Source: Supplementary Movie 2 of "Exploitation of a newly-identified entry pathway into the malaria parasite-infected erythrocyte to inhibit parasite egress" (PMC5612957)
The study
The authors grow the malaria parasite P. falciparum in human erythrocytes, isolate schizonts (late-stage infected cells holding many daughter parasites, called merozoites), and use live microscopy to ask how heparin, a large, highly charged sugar polymer, interacts with infected cells around the end of the parasite's cycle.

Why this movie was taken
To follow fluorescent heparin around a living late-stage infected cell. Schizonts of CP803, an artemisinin-resistant clinical isolate from Cambodia, were kept in medium with 20 µg/ml FITC-heparin at 37 °C in a sealed chamber and imaged by laser-scanning confocal microscopy. Left panel: FITC-heparin fluorescence (green); the labelled heparin is in the surrounding medium. Right panel: differential interference contrast (DIC) image of the same field. The printed clock runs from 0.00 to 43.70 s over 14 frames, about 3.4 s apart if evenly spaced. No scale bar is visible in the frames supplied.

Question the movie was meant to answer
Where is the labelled heparin relative to the infected cell, does this change during the recording, and how does any change relate in time to what the cell does in DIC?

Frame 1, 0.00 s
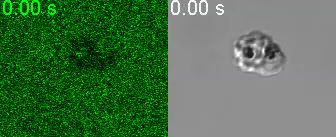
The system is a human erythrocyte at the end of a *P. falciparum* cycle, with daughter merozoites packed inside two barriers: the parasitophorous vacuole membrane and, outside it, the host cell membrane. From other work, a parasite kinase, PKG, triggers release of the protease SUB1, which activates proteins that break down the vacuole membrane. The host membrane and its spectrin skeleton are then weakened, becoming leaky shortly before they rupture and free the merozoites. FITC-heparin, too large and charged to cross an intact bilayer, therefore works as a permeability probe: signal inside the cell would report a breached host membrane, while signal concentrated on parasites would suggest binding to their surface.

At time zero, the infected cell is still compact and its contents are held together. Its lumpy, crowded interior in DIC fits a mature schizont, and the two dense bodies are probably haemozoin, the crystallised waste of haemoglobin digestion. Two of them suggest a double infection or two schizonts pressed together. Heparin is at least partly excluded, since the medium fluoresces while a faint, uneven shadow overlies the cell. The shadow is too noisy to prove a complete seal, and the weak specks near one dense body could be noise or scatter from pigment. No heparin accumulation is convincing yet.

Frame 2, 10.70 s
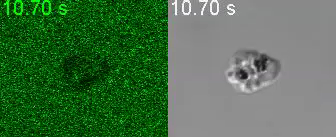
The host membrane has not ruptured: the infected cell has shifted and tilted as one unit over these 10.7 s, with both pigment bodies still inside and no merozoites dispersing. The heparin shadow moved with the cell, which strengthens the reading that the cell itself keeps much of the polymer out.

The interior stays at about 0.7 of the medium's FITC level, as at time zero, and the cell edge is no brighter than the medium. The few brighter specks inside the shadow lie near a pigment body and do not exceed the noise, so nothing here points to heparin leaking in. The signal that remains over the cell is probably light from labelled medium above and below it rather than heparin inside.

In DIC, the parasites and pigment are crowded to one side, and the smoother zone beside one pigment body is more exposed, probably residual host cytosol. The outline looks smoother too. In other work, schizonts round up before egress as the vacuole around the parasites changes from irregular to round (PMC13183284), but rotation alone could explain this view.

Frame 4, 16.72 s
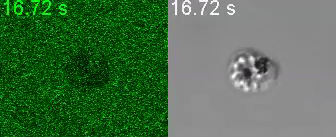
The parasitophorous vacuole membrane is probably breaking down: within the last 2.7 s the daughter parasites have come to stand out as separate units. Bright lobes, probably merozoites, now ring one central pigment body like petals. In other work, vacuole rupture shows in DIC as a sudden loss of overall contrast while the merozoites inside become more visible and mobile, often just after the schizont rounds up (PMC5500368). Here the host edge is also fainter, which fits. The two pigment bodies keep roughly the same relation to each other, so simple tumbling explains this less well than rearrangement inside the cell, though a focus shift may sharpen the lobes.

The cell is also rounding, but it is not yet circular. Its length is now about 1.2 times its width, down from about 1.3 at 10.70 s, and a shoulder remains on the side of the second pigment body. Earlier work describes this pre-egress form as a "flower", with a swollen vacuole and a reduced host compartment (PMC3564835).

Heparin remains partly excluded. The interior still has about three quarters of the medium's FITC level, and neither the parasites nor the cell edge carries label above the medium. If the vacuole has opened, the host membrane outside it is still keeping the polymer out. No merozoites have escaped.

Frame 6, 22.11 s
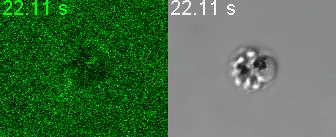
The host membrane still holds most heparin out, but the first trace of binding may have appeared at one place on the edge of the merozoite-rich side. FITC signal there was about 1.1 times the medium at 19.42 s and about 1.3 times at 22.11 s, more than the noise readily explains, while the rest of the edge stayed at or below the medium. The patch is small and ragged, so this is tentative. Heparin has not filled the cell: both the merozoite-rich half and the half with the second pigment body remain at about three quarters of the medium.

A small bright spot appeared at that pigment body by 19.42 s and became a short arc by 22.11 s. It is about as strong as the brightest noise peaks in the medium, and haemozoin may scatter laser light, so it is not proof of heparin entry.

Inside, the merozoites are more distinctly separated, and the outline is now almost circular with a thin outer rim, consistent with a loosened or lost vacuole membrane. The smooth zone has gained a sharp curved edge, so my earlier reading of it as simply host cytosol looks less likely; it may be a membrane-bound residual compartment, perhaps a swollen digestive vacuole. No merozoites have escaped.

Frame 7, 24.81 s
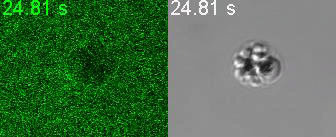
The infected cell is still intact, and its host membrane still excludes much of the heparin, but the two sides of the cell are beginning to differ. The shadow is deepest over the second pigment body and its smooth compartment, at about two thirds of the medium, and lighter over the merozoite-rich half, at about four fifths. The weak FITC patch on the merozoite-side edge is still there at about 1.3 times the medium. Its persistence in the same place makes local heparin binding more likely than noise. The bright arc beside the second pigment body is gone, so it was more likely noise or pigment scatter than collected heparin.

Inside, the parasites have shifted relative to one another. A rounded body, probably one or two merozoites, now bulges beside the second pigment body, and the smooth zone is reduced to a crescent around that pigment. Merozoites freed by vacuole breakdown could move this way, as seen in other work (PMC5500368), but rotation or a focus change could also contribute. A faint, nearly circular rim still encloses everything, probably the host membrane, and no merozoite has escaped.

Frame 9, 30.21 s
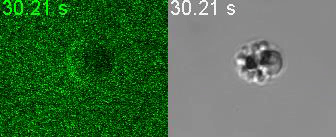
Heparin is now probably collecting along the merozoite-rich side of the infected cell, while no merozoite has dispersed. The patch at that edge has grown into a faint, broken arc, seen in part at 27.51 s and more continuous by 30.21 s, when it spans roughly a third of the circumference at 1.25 to 1.4 times the medium. Because the arc is brighter than the medium, filling by diffusion alone would not explain it. Heparin is probably binding, either to the outermost merozoites through a leaky host membrane or to that membrane itself. The noise cannot separate these, and refraction at the edge could contribute.

The two halves of the cell now differ clearly. Signal over the merozoites has risen to the medium's level, while the second pigment body and its smooth compartment remain at about 0.6. Heparin may therefore be entering between the merozoites, although light blurred from the bound arc could contribute. In DIC, that compartment again appears as a rounded, sharply bounded body holding the second pigment mass. It may be a residual body or a second, unsegmented parasite that still excludes heparin.

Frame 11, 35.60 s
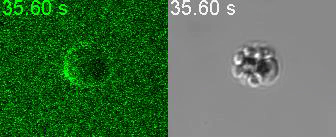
Heparin is now clearly binding at the edge of the infected cell, and the host membrane has probably become leaky without rupturing. The FITC arc reached about 1.6 times the medium by 32.91 s and 1.8 times by 35.60 s, too bright for refraction to explain well. Weaker signal now continues around more of the circumference, and the merozoite-rich interior has risen slightly above the medium. In other work, fluorescent phalloidin entering through the permeable host membrane labels the cell circumference just before rupture in the same way (PMC5500368).

Heparin bathed this cell from the start without an obvious rim, which suggests that binding sites have only recently become accessible. The label mainly follows the cell outline rather than circling individual merozoites, so I now favour the host membrane, probably its newly reachable inner face and skeleton. Outermost merozoites could contribute, since their processed surface protein MSP1 binds heparin in vitro (PMC4608996). The stronger merozoite side may be where heparin enters, but that is a guess.

The shadow has drawn in around the second pigment body and its smooth compartment, which probably still excludes heparin. In DIC, some merozoites look rounder and more separate, one sharply outlined at the margin, yet none has dispersed.

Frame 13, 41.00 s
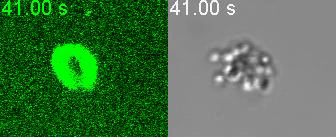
The host membrane ruptured between 38.30 and 41.00 s, and heparin bound massively at the same time. At 38.30 s the schizont still had its enclosing rim; the FITC arc on the merozoite side had reached about twice the medium, with faint signal continuing round towards the second pigment body. By 41.00 s that outline is gone, and DIC shows loose merozoites spread irregularly, some apart from the cluster, with the pigment bodies displaced.

FITC-heparin now forms a thick, saturated ring, its outer size close to that of the intact cell, around a small middle that is far dimmer but still above the medium. Two merozoites lying fully clear of the ring carry no label above the medium, so the main target is probably the ruptured erythrocyte membrane, as I favoured at 35.60 s. Saturation could still hide binding to merozoites within the ring or against its edge.

In other work, the membrane at egress curls outward around the opening into a doughnut-shaped roll, then buckles and turns inside out within about 0.4 s (PMC4233320). That would expose its inner face and skeleton to heparin almost at once, and curling could explain both the ring form and its thickness, although these frames are too far apart to show it. The earlier weak rim then probably reported limited access before rupture, and the jump reports full exposure.

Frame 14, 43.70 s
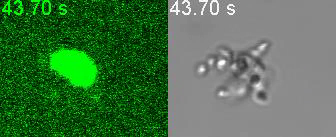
The ruptured erythrocyte membrane has probably drawn together into a narrower, heparin-coated remnant while the merozoites keep dispersing. In 2.7 s the FITC ring lost its dimmer middle and became a solid mass with one indented side; its footprint shrank by about a quarter, mostly in width. This fits a membrane curling and folding on itself. Heparin filling the space, or the sheet turning to a different angle, could also close the gap, and saturation hides any folds.

Several merozoites now lie well outside this mass, singly or in short arms, and so does one pigment-containing body. The farthest merozoite carries no label above the medium. At least one that is clear of the mass, and probably another in an arm beside it, has weak label at about 1.6 times the medium, and a spot of about twice the medium lies on the pigment-containing body, where scatter could contribute. All are far dimmer than the saturated remnant. This strengthens the case that the host membrane, probably its exposed inner face and skeleton, is the main target, although merozoites overlying the remnant cannot be judged. In other work, heparin binds the merozoite surface protein MSP1 and blocks invasion (PMC4608996); weak binding to some merozoites, or fragments of host membrane stuck to them, would explain these spots.

Overall, heparin was largely excluded at first, bound weakly at one part of the edge from about 22 to 25 s, spread and strengthened there from about 30 s, then bound massively at rupture.

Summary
A *P. falciparum* schizont holds its merozoites inside a vacuole membrane and the erythrocyte membrane, and egress breaches both. In other work, parasite proteases drive this; the vacuole membrane ruptures first, and the host membrane becomes leaky shortly before it breaks (PMC8167364). FITC-heparin reports when that barrier fails and when binding sites are exposed.

Until about 17 s heparin was largely excluded, with about three quarters of the medium's signal over the cell and no label at its edge. The cell rounded up between 14 and 22 s, its merozoites became distinct at 16.72 s and shifted around the pigment by 24.81 s, probably because the vacuole membrane had broken down. A weak FITC patch appeared on the merozoite-rich edge at about 22 s. It grew into an arc by 30.21 s and reached 1.6 to 2 times the medium between 32.91 and 38.30 s, probably because the host membrane was becoming permeable. That membrane ruptured between 38.30 and 41.00 s, freeing merozoites as heparin coated a thick ring. By 43.70 s the ring was a narrower, saturated mass, probably the folded erythrocyte membrane, with merozoites spreading around it.

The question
Heparin starts in the medium, mostly outside the infected cell. It then binds weakly at one part of the edge before rupture (tentative at 22.11 s, persistent at 24.81 s, clear by 32.91 s), and strongly once the cell opens (41.00 s), ending on a compact remnant (43.70 s). For this one cell, the first weak signal precedes rupture by 16 to 19 s and the clear rim by 5 to 8 s; the large increase falls within the same 2.7 s interval as rupture. The timing of the clear rim fits other work, where calcium rushes into the host cell 1 to 11 s before egress (PMC3564835).

The target is only partly resolved. Detached merozoites carry no label or weak label, far dimmer than the remnant, so the erythrocyte membrane is the likely main site. Another movie of this study agrees: a remnant is strongly labelled, merozoites chained to it weakly, and most separate ones hardly at all. Saturation hides any labelled merozoites within the remnant here. Leakiness is inferred mainly from the rim; signal over the merozoites also rose from below to above the medium, but blur from the rim could contribute.

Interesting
The pre-rupture signal began and stayed strongest on the merozoite-rich side. Local membrane weakening there could let heparin reach the inner face first, although outer-surface changes or heparin binding to processed MSP1 on nearby merozoites (PMC4608996) could do the same. Confidence is good for the asymmetry and low for the cause. Adding a membrane dye and fluorescent phalloidin, and stalling rupture with E64, which blocks rupture but not leakage (PMC5500368), would test it.

A smooth, rounded compartment around the second pigment body still appeared to exclude heparin at 38.30 s, and a rounded pigment-containing body lay outside the bright mass at 43.70 s. It may be a sealed residual body or a second, unsegmented parasite. I am fairly sure of the compartment and unsure of its identity. DNA and vacuole-membrane markers would distinguish these.

The remnant compacted within 2.7 s, while several merozoites stayed in short arms. Membrane curling could explain the first; heparin bridging could contribute to both. In the other movie, chains of merozoites beside a remnant persisted for about six minutes, but neither movie includes egress known to be without heparin. Confidence in any heparin effect is low. Comparing egress with no heparin, unlabelled heparin and desulfated heparin would test it.

